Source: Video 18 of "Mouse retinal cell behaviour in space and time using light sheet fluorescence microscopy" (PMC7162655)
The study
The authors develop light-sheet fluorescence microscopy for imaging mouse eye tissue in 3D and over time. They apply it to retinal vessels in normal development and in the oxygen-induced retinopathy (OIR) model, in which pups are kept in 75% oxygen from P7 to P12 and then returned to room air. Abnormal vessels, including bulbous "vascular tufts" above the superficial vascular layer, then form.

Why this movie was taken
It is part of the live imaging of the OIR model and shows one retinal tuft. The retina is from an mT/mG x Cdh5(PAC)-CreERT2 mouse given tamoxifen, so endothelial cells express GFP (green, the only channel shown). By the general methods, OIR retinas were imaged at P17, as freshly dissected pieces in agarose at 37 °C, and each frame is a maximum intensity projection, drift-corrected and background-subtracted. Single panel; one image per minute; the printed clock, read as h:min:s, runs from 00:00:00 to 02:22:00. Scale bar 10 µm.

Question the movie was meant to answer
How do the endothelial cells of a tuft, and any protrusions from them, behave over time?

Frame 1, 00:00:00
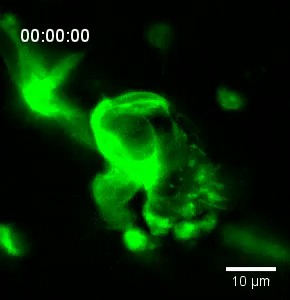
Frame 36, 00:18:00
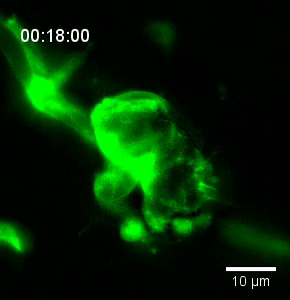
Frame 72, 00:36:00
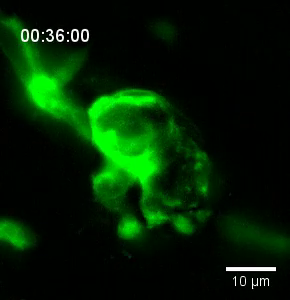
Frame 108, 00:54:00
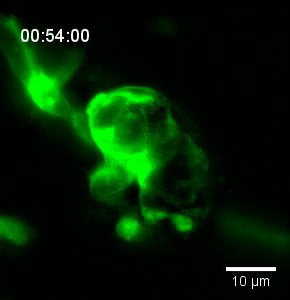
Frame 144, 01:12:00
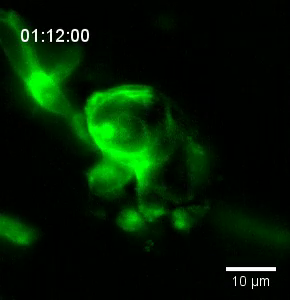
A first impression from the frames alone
The same flank changes from spiky probing to a smooth-rimmed ring. Seen: short-lived spikes and knobs cover the flank until about 00:33, the flank dims and smooths by 01:12, a rim surrounds a dark space from about 01:37-01:48, and a broad-rimmed ring about 12 µm across is present at 02:05-02:13. Established: filopodia and ruffles are driven by actin assembly. Inference: a cell may be switching from probing to spreading or lumen enclosure, or losing cortical activity and swelling in the explant. The order, with protrusions lost before the rim appears, is a testable link between probing and compartment formation. The flank's overall dimming makes part of the smoothing uncertain.

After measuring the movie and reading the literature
A spiky vessel-bulb flank goes quiet, then rounds
In the one diseased-retina vessel bulb filmed, one side stops sending out hair-like spikes after about 40 minutes and an hour later looks like a smooth ring, but the dark centre was already there and the outline shrank, so this looks more like rounding, or a shift in what the image captured, than a new channel forming.

What cannot be tested comes first: there is one tuft, one projection, and no nuclear, lumen or viability marker. Cause and cell identity below are inference.

A retinal tuft is a lump of misgrown endothelium. Here its outer flank starts as an active surface, with needle-like filopodia that appear and vanish within minutes, and ends as a smooth ring. The first reader wondered whether probing gives way to enclosure of a space.

Spike loss is real. The flank dims, so I dimmed each early frame to the late brightness and counted again. Spikes are still found in 34 of 40 frames before 40 minutes, against 11 of 40 at 50-89 minutes, where the count is near the false-positive level of an empty area. The loosest threshold gives a weaker contrast, 34 against 24. Smoothing of surface knobs is less secure: until about 75 minutes it is no more than dimming would give. One thick streak persists late.

The ring is also real in the projection. Its rim doubles in absolute brightness between 102 and 132 minutes while the reference keeps bleaching, and the upper margin can be watched pulling in.

The new compartment is not supported. The dark centre is in place within the first quarter hour and clear by 36 minutes. The right-hand outline shrinks from 7.2 to 5.6 µm as the ring forms. That argues against inflation, spreading and swelling. The centre may be an unlabelled nucleus or one of the holes that the paper shows in other tufts.

Rounding is my preferred reading, but a test went against it. Flank and dome both lose sharpness as the ring forms, while the upper-left vessel does not, and the flank's brightness falls and then recovers. A tilt or shift of the lobes could therefore produce part of the ring. It does not explain spike loss, during which flank sharpness rises.

Stress is suggested, not shown. The dome bulges at 110-134 minutes. One cell in each of the two other OIR movies smooths and blebs, or rounds and collapses, at 80-141 minutes. The two non-OIR movies show no such change in sampled frames, but differ in age, length and interval.

The paper measures these spikes and says most activity falls in the first few hours; it reports blebbing, division and apoptosis elsewhere in OIR retinas. Zebrafish tip cells keep filopodial dynamics through mitosis, which speaks against division here. What is left as new is the order of two events on one flank: a minor addition.

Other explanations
1) Tuft lobes shift or tilt, so different planes enter the projection (0.25). For: sharpness drop in flank and dome at ring onset, local 2.7 µm shift, brightness loss and recovery. Against: upper-left vessel stays sharp; flank sharpness rises, not falls, through the spike-loss period (0.096 to 0.123 over 0-100 min), so blur does not explain spike loss; edge is seen pulling in. May coexist with rounding.
2) Live-cell blebbing or mitotic rounding (0.2). For: paper reports blebbing motility and division in OIR retinas; dome bulge partly falls back by 136-141 min. Against mitosis: no division by 2:22; spikes go over an hour earlier, while zebrafish tip cells keep filopodial dynamics through division.
3) Lumen or compartment enclosure (0.07). For: closed rim, dark centre. Against: core pre-exists and outline shrinks; no lumen marker.
4) Bleaching or display alone (0.03). Against: matched-dimming test and absolute rim rise.
Unassigned: 0.05.

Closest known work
Nearest opened: PMC7162655, the source: same movie, filopodia measured, blebbing and apoptosis noted elsewhere in OIR retinas. Left as new: only the timing of spike loss within this movie and the later ring on the same flank (1 of 1). PMC4610218 (opened): zebrafish endothelial mitotic rounding with blebs; differs in that filopodial dynamics persist and the cell divides. PMC5562711 (opened): ROCK-1-linked non-apoptotic endothelial blebbing in diabetic rat retina; differs in being mostly fixed tissue, luminal, without tufts or spike loss. Not opened, abstracts only: PMC7603353, PMC9944300, PMC11841990 (blebbing and pressure mechanics), PMC4507007 (lateral filopodia before lumen formation in an organotypic assay, nearest to the lumen reading). Searches returned no other time-lapse of an OIR tuft.

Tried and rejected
Fixed-threshold ridge counter: rose late (0.5 to 1.6 per frame) because of debris and the persistent upper streak, so failed the visible case. Whole-flank roughness (0.13 to 0.18) did not follow visible smoothing. Relative knob counts (6.8 to 0.6) lean on noise in dim tissue. Frame-to-frame texture correlation only crept from 0.82 to 0.90. A uniform 0.45 dimming double-dimmed already dim frames; replaced by frame-matched dimming. Video 19 cell-area segmentation merged with vessels. Lower-right and bottom radii are contaminated by the separate lower blobs. Lower-blob drift disagrees between methods: about 3-4 µm upward by kymograph, 0.6 µm by box correlation, so it is not used.

